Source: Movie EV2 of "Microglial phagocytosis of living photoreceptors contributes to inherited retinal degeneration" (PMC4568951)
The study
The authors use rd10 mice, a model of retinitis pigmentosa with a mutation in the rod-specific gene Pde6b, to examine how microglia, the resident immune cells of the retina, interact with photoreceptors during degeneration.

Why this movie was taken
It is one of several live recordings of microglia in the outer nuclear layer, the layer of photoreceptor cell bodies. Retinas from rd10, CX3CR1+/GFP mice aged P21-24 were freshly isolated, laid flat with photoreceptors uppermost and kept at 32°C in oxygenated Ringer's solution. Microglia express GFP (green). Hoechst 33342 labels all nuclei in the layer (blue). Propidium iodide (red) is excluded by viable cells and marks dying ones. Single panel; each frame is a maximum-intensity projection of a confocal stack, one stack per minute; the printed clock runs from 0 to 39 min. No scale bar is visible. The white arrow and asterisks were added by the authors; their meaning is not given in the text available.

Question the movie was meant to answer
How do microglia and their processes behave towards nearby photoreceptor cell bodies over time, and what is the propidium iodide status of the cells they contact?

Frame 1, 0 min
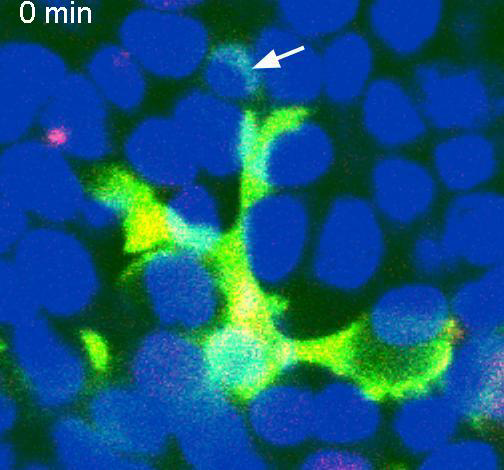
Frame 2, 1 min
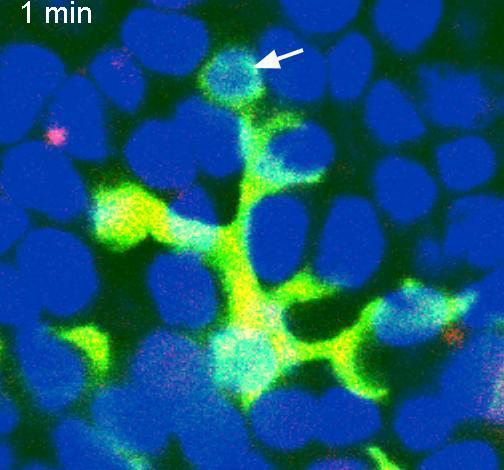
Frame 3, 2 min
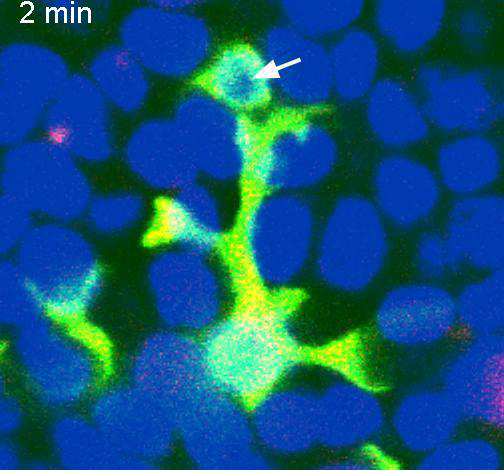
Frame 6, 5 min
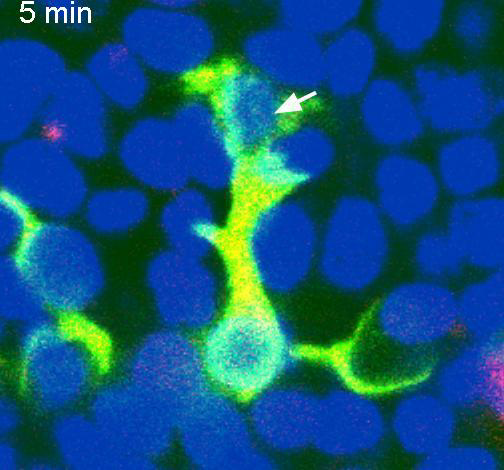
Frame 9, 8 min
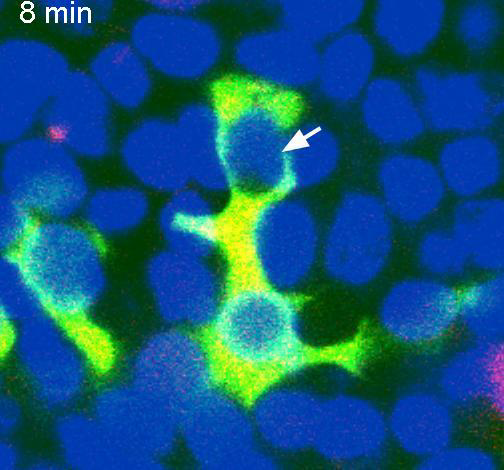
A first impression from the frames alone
Microglia wraps, hauls in and internalises a rod that still excludes propidium iodide. Seen: GFP rings the rod nucleus at 1 min, loosens at 3-5 min, then re-forms as a cap with flanking arms at 8 min and a thin ring at 9 min. The nucleus moves to the soma by 11-12 min while most neighbours stay put. No clear propidium iodide signal appears in it before entry. Established: propidium iodide exclusion means an intact membrane, not a healthy cell. Inference: the microglia removes a rod before membrane rupture, so phagocytosis may contribute to rod death as well as clearing corpses. An early apoptotic or phosphatidylserine-exposing rod remains possible.

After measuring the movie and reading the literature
Microglia swallows a dye-excluding rod cell
In one recorded event in a degenerating mouse retina, an immune cell wraps a photoreceptor that shows no uptake of a death dye and pulls it into its own body within about 12 minutes, which is what the source paper reports.

What the movie cannot test comes first. It has no optical sections, so a closed shell around the swallowed cell is not shown. It has no live apoptosis marker. Once the nucleus is under the bright soma its dye status is unreadable.

Within those limits the first reader's description holds for the one arrowed event. A microglia in the rd10 photoreceptor layer puts a GFP-bright cup on a nucleus at 1-2 min, remodels it, and the nucleus travels down the process to the soma by 11-12 min. It moves 210 px while ten neighbours move a median of 10.5 px; drift is a few pixels. The ring has gaps at 8-9 min and closes in projection only at 11 min. Two neighbours that were touched but not swallowed reach the same coverage (67% and 75%), so transport, not the ring, is the evidence for capture. The nucleus dims and jumps between 4 and 5 min, so its identity across that step is likely rather than proven.

Red rises with green even outside nuclei, so I compared the captured nucleus with nuclear pixels of the same green level. It has no extra red in 12 of 12 frames before and at entry. The same test picks out a faintly red neighbour in 5 of 5 frames and a strongly red soma nucleus later. Frames 2-4 are weaker because bright GFP covers the nucleus.

One capture each in EV3 and EV4 also lacks red before entry, giving 3 of 3 examined.

The likeliest explanation is engulfment of a photoreceptor with an intact membrane. That it was healthy is not shown; it may have exposed phosphatidylserine. That uptake contributes to rod death is untested here and rests on the paper's depletion and cRGD experiments.

The source paper reports all of it: the legend, Figure 5B, 36 of 37 events on PI-negative somata, and swallowed nuclei mostly negative for early apoptosis markers. A 2016 paper from the same group shows the same steps (PMC4958518). Nothing in the submitted finding is new, so it scores low.

One feature goes unmentioned for this movie. A nucleus already in the soma at 5 min grows about threefold redder by 39 min at constant green. The paper describes swallowed rods turning PI-positive inside phagosomes, so an earlier meal is the simple reading. That it is the microglia's own nucleus is less likely (about 15%), and this file cannot decide.

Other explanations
1. The cell already exposed phosphatidylserine but was not permeable: likely (60%) and compatible with the main reading. For: PS and annexin V staining in the P21-22 layer. Not tested on this cell.
2. It was already in early apoptosis (15%). Against: swallowed nuclei were mostly caspase-3- and PARP-negative, in other, fixed cells. Not testable here.
3. It slid over or under the microglia without being swallowed (5%). For: incomplete ring at 8-9 min, no optical sections. Against: long transport inside the stalk and a full ring at 11 min.
4. The arrow joins two nuclei across 4-5 min (10%). For: dimming and a 31 px jump. Capture from 5 min would still stand.
5. PI missed through scaling or bleed-through (under 5% for frames 6-12). Against: the same test finds a faintly red nucleus. For frames 2-4 it is less secure.

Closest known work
Nearest: PMC4568951 (source, opened): same event, same conclusion; nothing in the submitted finding is left as new. PMC4958518 (opened, passages): same group, rd10 explants, Hoechst and PI live imaging, same probing, engulfment and transport; differs by comparing CX3CR1 genotypes. PMC9205596 (opened, passages): live germ-cell progenitors killed by phagocytic cyst cells in fly testis; same principle, other tissue. PMC6161320 (abstract only): microglia phagocytose living PS-exposing tau neurons in co-culture.

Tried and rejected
Drift as cause of movement: rejected. Bleed-through hiding PI: tested with green-matched pixels, with positive controls. Ring completeness as proof of engulfment: rejected, since two unswallowed neighbours reach 67-75%. Frame 13 shows apparent red excess of 37 at the rod site, but green is saturated (247), so it is not counted for or against. Following the rod's PI status after entry failed because of overlap. No identical consecutive frames.

